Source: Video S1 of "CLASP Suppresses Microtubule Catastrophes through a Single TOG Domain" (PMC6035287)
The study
The authors rebuild microtubule growth from purified proteins on glass, without cells, and test how microtubule tip-binding proteins affect switching from growth to shortening (catastrophe), including when growth is physically obstructed.

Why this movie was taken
It belongs to the barrier experiments and shows conditions without CLASP. Microtubules grow from stabilised seeds fixed to the coverslip, inside 15 µm wide channels bounded by 1.7 µm high SiO2 walls, at 30°C with 15 µM porcine brain tubulin. Left panel: tubulin only; rhodamine-tubulin (grey) shows the microtubule. Right panel: with 20 nM GFP-EB3 (green), a protein that binds growing microtubule ends; rhodamine-tubulin is magenta. The wall is not labelled in the frames. TIRF microscopy. The printed clock (min:s) runs from 00:04 to 13:16, about 4 s per frame, although the legend gives a 2 s interval. The right clip is shorter and its panel is black after it ends. Printed scale bars 1 µm.

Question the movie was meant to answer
What do a microtubule and its growing end do on meeting a rigid barrier, with and without EB3?

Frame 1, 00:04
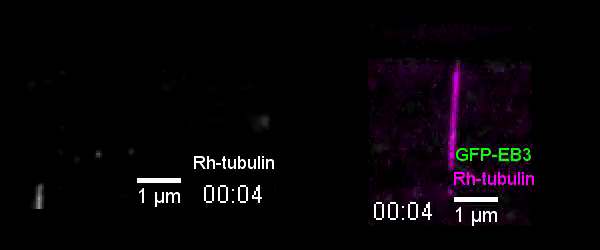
These are dynamic microtubules rebuilt from purified tubulin, with each filament elongating from a stabilised seed as GTP-tubulin adds to its end. The lattice hydrolyses that GTP after assembly, so a growing end keeps only a short stabilising cap, and losing the cap triggers catastrophe. In other reconstitutions, EB3 binds this cap region as a comet, speeds growth and makes catastrophe more frequent. A rigid wall should hinder tubulin addition while hydrolysis continues, so the cap could shrink until the end collapses. Alternatively, the polymer could keep growing by buckling or sliding along the wall. The movie probes these outcomes without CLASP.

In tubulin alone, only a stub of microtubule, roughly half a micrometre long, lies in view, with open space ahead of it. It could be the seed or the front of a longer filament, and one frame cannot show whether it is growing. With EB3, a straight microtubule already spans more than 2 µm, and its upper end reaches the line where background fluorescence drops, probably the channel wall. No distinct GFP-EB3 comet marks that end, so there is no sign yet of a large EB-binding cap. The end may be paused, shortening or growing with too little EB3 to detect. The filament's straightness gives no hint of compressive buckling.

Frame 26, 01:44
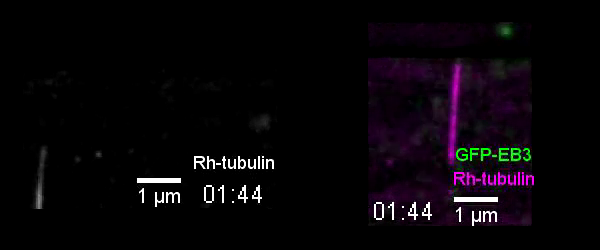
With EB3, the microtubule end shortens, rests, regrows to the channel edge and there loses its EB3 twice without retreating. Its EB3-free end first draws back about 0.2 µm by 00:12, which supports the earlier shortening reading, and then rests until 00:52. The bright shaft where it stops is probably the stabilised seed, with only a short dynamic piece beyond it. GFP-EB3 reappears at 00:56 and the end regrows to the probable wall by about 01:08, so fresh growth has rebuilt an EB-binding cap. At the wall EB3 dims within seconds, flares again at 01:28 and has faded by 01:40, while the end stays extended. This fits hydrolysis eroding the cap once the wall slows tubulin addition, with one short burst of addition rebuilding it, though chance fluctuation of the cap is possible. No catastrophe has followed by 01:44, so loss of visible EB3 does not mean instant collapse. The shaft never buckles.

In tubulin alone, the microtubule keeps elongating, by roughly 0.8–0.9 µm in 100 s (about 0.5 µm/min). Its end bends slightly but still has open space ahead, so this growth is not yet a barrier response.

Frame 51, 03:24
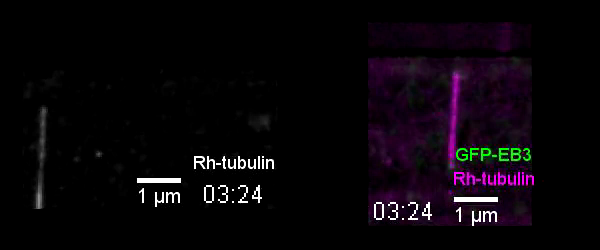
With EB3, the microtubule shortens only after a wait at the wall, then repeats the whole cycle. Its EB3-free end stays extended until 01:56 and drops about 0.2 µm by 02:00, about 20 s after EB3 faded. It rests until 02:24, then a bright GFP-EB3 spot from 02:28 marks a rebuilt cap, which the end carries to the probable wall by about 02:40. EB3 fades there to a trace by 02:56, the end holds until 03:12, and by 03:16 it is back where it rested before. Returning to the same stop strengthens the idea that a stabilised seed ends there. In washout experiments, removing all tubulin brings catastrophe after several seconds (PMC4829430), so these longer waits suggest that the wall hinders tubulin addition without abolishing it, or that a cap too small to see survives. EB3's own catastrophe-promoting activity may contribute. The shaft stays straight.

A second, blurred microtubule beyond the wall grows toward the same edge with its own EB3 spot. That spot vanishes on arrival, by about 02:56, while its shaft stays in place, though its end could have grown out of the illuminated layer.

In tubulin alone, the microtubule adds another 0.9 µm at an almost unchanged rate. Its free end sways and then straightens, probably thermal motion rather than compression, with open space still ahead.

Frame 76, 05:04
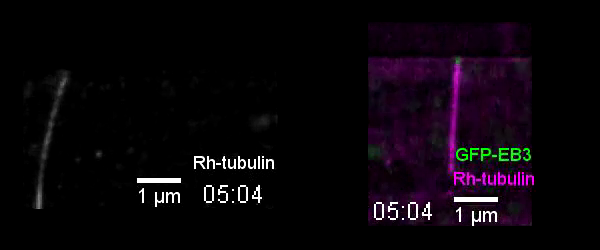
With EB3, the microtubule stays at its resting stop without a cap for over a minute, then makes a third excursion to the wall. Its upper end is still and EB3-free from 03:24 to 04:32. Such a long pause at the same place fits a bare stabilised seed waiting to restart growth. By 04:48 a bright GFP-EB3 spot shows a newly built cap just short of the wall. By 05:04 the end is at the wall with only faint EB3, so the cap has again shrunk on contact, probably because hydrolysis continues while tubulin addition is hindered. No catastrophe is visible yet. The opposite end also grows: EB3 flashes there at 04:08–04:12 and its tubulin creeps outward by roughly 0.2 µm by 05:04, the slow growth expected of a minus end, though polarity is not marked.

In tubulin alone, the microtubule gains roughly another 0.9 µm. After little advance between 04:32 and 04:48, it bends, carrying its end about 0.5 µm sideways near where background speckle stops. This could be wall contact with compressive bending and sliding, but thermal sway remains possible.

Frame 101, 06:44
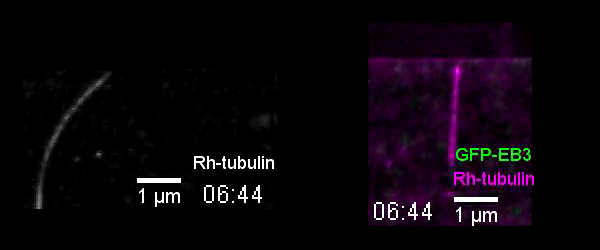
In tubulin alone, the microtubule now responds to the barrier: it stalls, then grows again as it bends and slides its end along the wall. Until about 05:28 its length does not measurably change, although the end already moves sideways. From there to 06:44 it gains about 0.45 µm (0.35–0.4 µm/min, against 0.5–0.6 when free), probably because compression hinders tubulin addition. The end moves about 1 µm sideways over the whole interval but gets no closer to the far side of the channel, while the shaft bows into an arc. Such one-way movement argues against thermal sway and settles the earlier doubt in favour of wall contact. No catastrophe follows even the stall, so enough protective cap presumably survives.

With EB3, the end waits about a minute at or within 0.1 µm of the wall with almost no EB3, from about 05:08 to 06:04, and falls back to its stop only at 06:08. So long a wait suggests a stalled end that is still held by a remnant cap or by slow tubulin addition. The rest is then only about 10 s: EB3 returns at 06:20, is bright at 06:28 and gone by 06:44, with the end still extended near the wall. The opposite end shortens at 05:08, and brief EB3 there at 06:04 and 06:12 again suggests short growth. This short, straight filament probably resists buckling better than the longer one.

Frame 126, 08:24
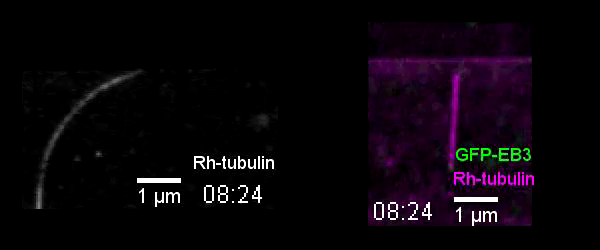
In tubulin alone, the microtubule keeps growing against the barrier by turning its end along the wall. The end slides another 0.7 µm or so sideways without getting closer to the wall. The shaft bows further, so the end now meets the wall at a shallower angle, which probably lets tubulin add with less head-on load. The filament gains roughly 0.6 µm, still below its free rate. Most of the sliding comes before 07:32; growth then slows to about 0.3 µm/min and the arc has nearly stopped moving by about 08:08. No shortening follows, so a protective cap presumably survives this partial hindrance.

With EB3, the microtubule goes through two more collapses. The bare end falls from near the wall at 06:52 and rests at the seed-like stop through 07:32. A bright GFP-EB3 spot at 07:36–07:40 reports a new cap, and EB3 weakens from 07:44 as the end comes within about 0.1 µm of the wall. At 07:56 the end is still extended but EB3-free, and by 08:00 it has shortened. Collapse now follows EB3 loss within seconds, unlike the earlier long waits. Contact is too close to resolve by light microscopy, so EB3-promoted spontaneous catastrophe remains an alternative to wall-induced loss. The shaft stays straight.

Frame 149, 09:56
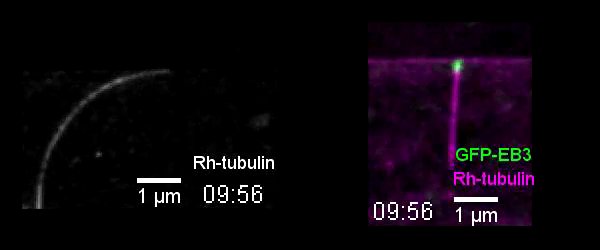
With EB3, the microtubule goes through its clearest wall-linked catastrophe so far, then starts growing again. GFP-EB3 marks a new cap from 08:28 and is bright at 08:32. By 08:44 the end is at the wall with weaker EB3, by 08:56 only a faint trace is left, and at 09:00 the bare end shortens to its usual stop. This order of contact, cap loss and retreat has now recurred, which favours hydrolysis outrunning hindered tubulin addition, although EB3 may add to the instability. The end rests for a little over half a minute. At 09:40 bright EB3 sits almost at the seed-like stop, as expected for a cap just forming there, and by 09:56 it is at the wall, still bright.

In tubulin alone, the microtubule now grows along the wall rather than sliding along it: its end advances about 0.6 µm while the arc behind hardly moves, so the advance is mostly new lattice. Its end segment turns almost parallel to the wall, so tubulin addition probably faces little head-on resistance, and growth picks up to about 0.45 µm/min after 09:08. It still shows no catastrophe.

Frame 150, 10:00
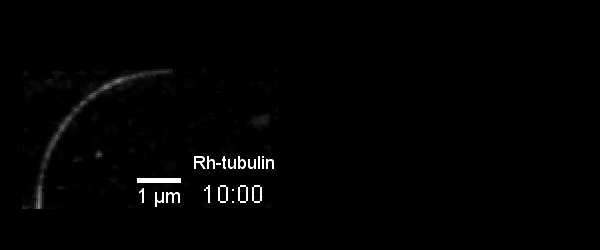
The EB3 recording ends here, so its microtubule's last wall contact has no visible outcome. It was last seen at 09:56 with a bright GFP-EB3 cap at the wall. The blank panel is the end of the clip and says nothing about cap loss or disassembly. What the record does show is a short, straight microtubule that repeatedly regrew a cap, lost it at or near the wall and shortened to the same stop, without ever buckling.

In tubulin alone, the microtubule keeps its bent shape with its end lying along the wall. Any advance in these 4 s is at most about 0.05 µm, too small to separate from flicker, though growth at its recent rate would add only about that much. It shows no catastrophe. The contrast between the two cannot be credited to EB3 alone, because the tubulin-only filament is longer and probably bends more easily, which relieves the load on its end.

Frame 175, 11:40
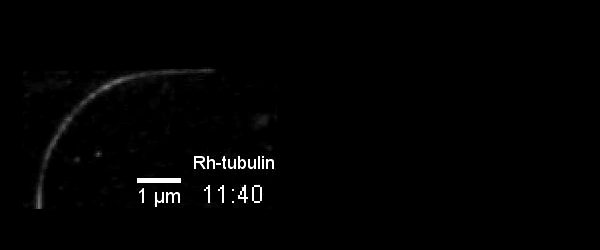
In tubulin alone, the microtubule goes on growing along the barrier, and its growth has recovered to about its free rate. The end advances roughly 0.9–1 µm along the wall in 100 s (0.5–0.6 µm/min), compared with the slower gain while it was meeting the wall more head-on. The arc behind stays still, so the advance is new lattice added at the end rather than the whole filament sliding. The last micrometre or so now lies straight against the wall, presumably held there by the bent shaft's elasticity.

This recovery supports the earlier idea that a shallow contact angle relieves the load and lets tubulin addition keep ahead of hydrolysis, although no cap marker is present to show it. The microtubule shows no catastrophe, so contact with a rigid wall alone does not force one if the end can be redirected.

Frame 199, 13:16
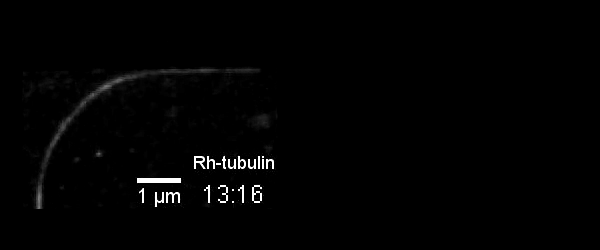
In tubulin alone, the microtubule keeps growing along the barrier without catastrophe to the end of the movie, adding about 1 µm in 96 s (0.6–0.7 µm/min, at least its free rate). The bright lattice seems to gain only about 0.1 µm by 12:12, but by 12:28 the end is almost 0.5 µm on, beyond a dim stretch that stays dim to the end. The slow start was therefore probably growth through a sparsely labelled patch rather than a true pause. That dim patch also stays in place while the end moves on, and the arc behind hardly moves, so the advance is new lattice, now a straight run of about 2 µm against the wall.

Steady growth again supports the idea that redirection removes most of the load, so tubulin addition presumably keeps a protective cap ahead of hydrolysis. The movie thus shows two outcomes: a long microtubule bends, slides and keeps growing, while the short, straight one with EB3 repeatedly loses its cap and shortens. With one main filament each, geometry and EB3's effect cannot be separated.

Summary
A microtubule grows as GTP-tubulin joins its end while the lattice behind hydrolyses GTP. Survival depends on keeping a stabilising cap, which GFP-EB3 binding reports.

With tubulin alone, the microtubule grew freely at 0.5–0.6 µm/min until about 04:40. It then met the probable wall, bent, and made no measurable gain from about 04:52 to 05:28. Growth resumed at about 0.35–0.4 µm/min while the end slid along the wall and the shaft bowed. By about 08:08 the arc had nearly stopped moving, and the end then grew along the wall. It reached 0.5–0.7 µm/min after 10:00 and laid a straight run of about 2 µm by 13:16, with no catastrophe.

With EB3, a short, straight microtubule lost about 0.2–0.3 µm of dynamic lattice again and again, returning to one stop that is probably its seed end. It shortened by 00:12 and at 02:00, 03:16, 06:08, 06:52, 08:00 and 09:00. A bright EB3 cap marked each regrowth, then faded at or within about 0.1 µm of the wall. The clip ended after 09:56 with a capped end at the wall.

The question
The movie answers partly. Without EB3, the end can meet a rigid barrier, stall, bend the shaft, slide, and then grow along the wall. With EB3, the end reaches the wall, EB3 fades first, and shortening follows without buckling. All six shortenings whose cap loss was filmed show this order. The wait between EB3 loss and collapse ranges from a few seconds (08:00, 09:00) to about 20 s (02:00, 03:16) and a minute (06:08). After complete tubulin washout catastrophe comes within several seconds (PMC4829430), so the short waits fit a cap that is no longer renewed, and the long ones suggest slow continued addition or a remnant cap. A gap of 0.1 µm is too small to prove contact, so spontaneous catastrophe remains possible in some cycles.

The contrast cannot be assigned to EB3. Each condition has one main filament, and the tubulin-only one is longer and probably bends more easily. The paper's other barrier movies, with CLASP2α plus EB3, show long filaments buckling or growing along the wall, so EB3's presence does not by itself rule this out, although CLASP may be what permits it. The wall is not labelled on purpose, and the cap is invisible without EB3.

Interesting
1. Growth seems to depend on contact angle: it stalled when the end met the wall head-on, resumed as it turned, and recovered once parallel. Redirection may relieve load enough to preserve the cap. Confidence is moderate, from one filament. Vary wall angle and free length, and measure growth rate and catastrophe.

2. Waiting times vary at both places. The end stayed at the wall without visible EB3 for seconds to a minute, and the seed-like stop restarted growth after about 10 s (06:08) to over 80 s (03:16). Chance cap loss and chance nucleation could explain this. Confidence is high for the variation and low for the cause. Label seeds separately and collect many waits at several tubulin concentrations.

3. The opposite end also seems dynamic. EB3 flashed there several times, and tubulin extended by roughly 0.2 µm between 04:08 and 05:04 before shortening at 05:08. It is probably the minus end. Confidence is moderate for growth, because a printed label lies beside it, and low for polarity. Use polarity-marked seeds.

4. A second, blurred microtubule beyond the wall grew to the same edge with EB3, lost its EB3 spot by about 02:56, and its shaft stayed until the clip ended. It may have stalled there or grown out of the illuminated layer. Confidence is low. Image the full depth of the channel.

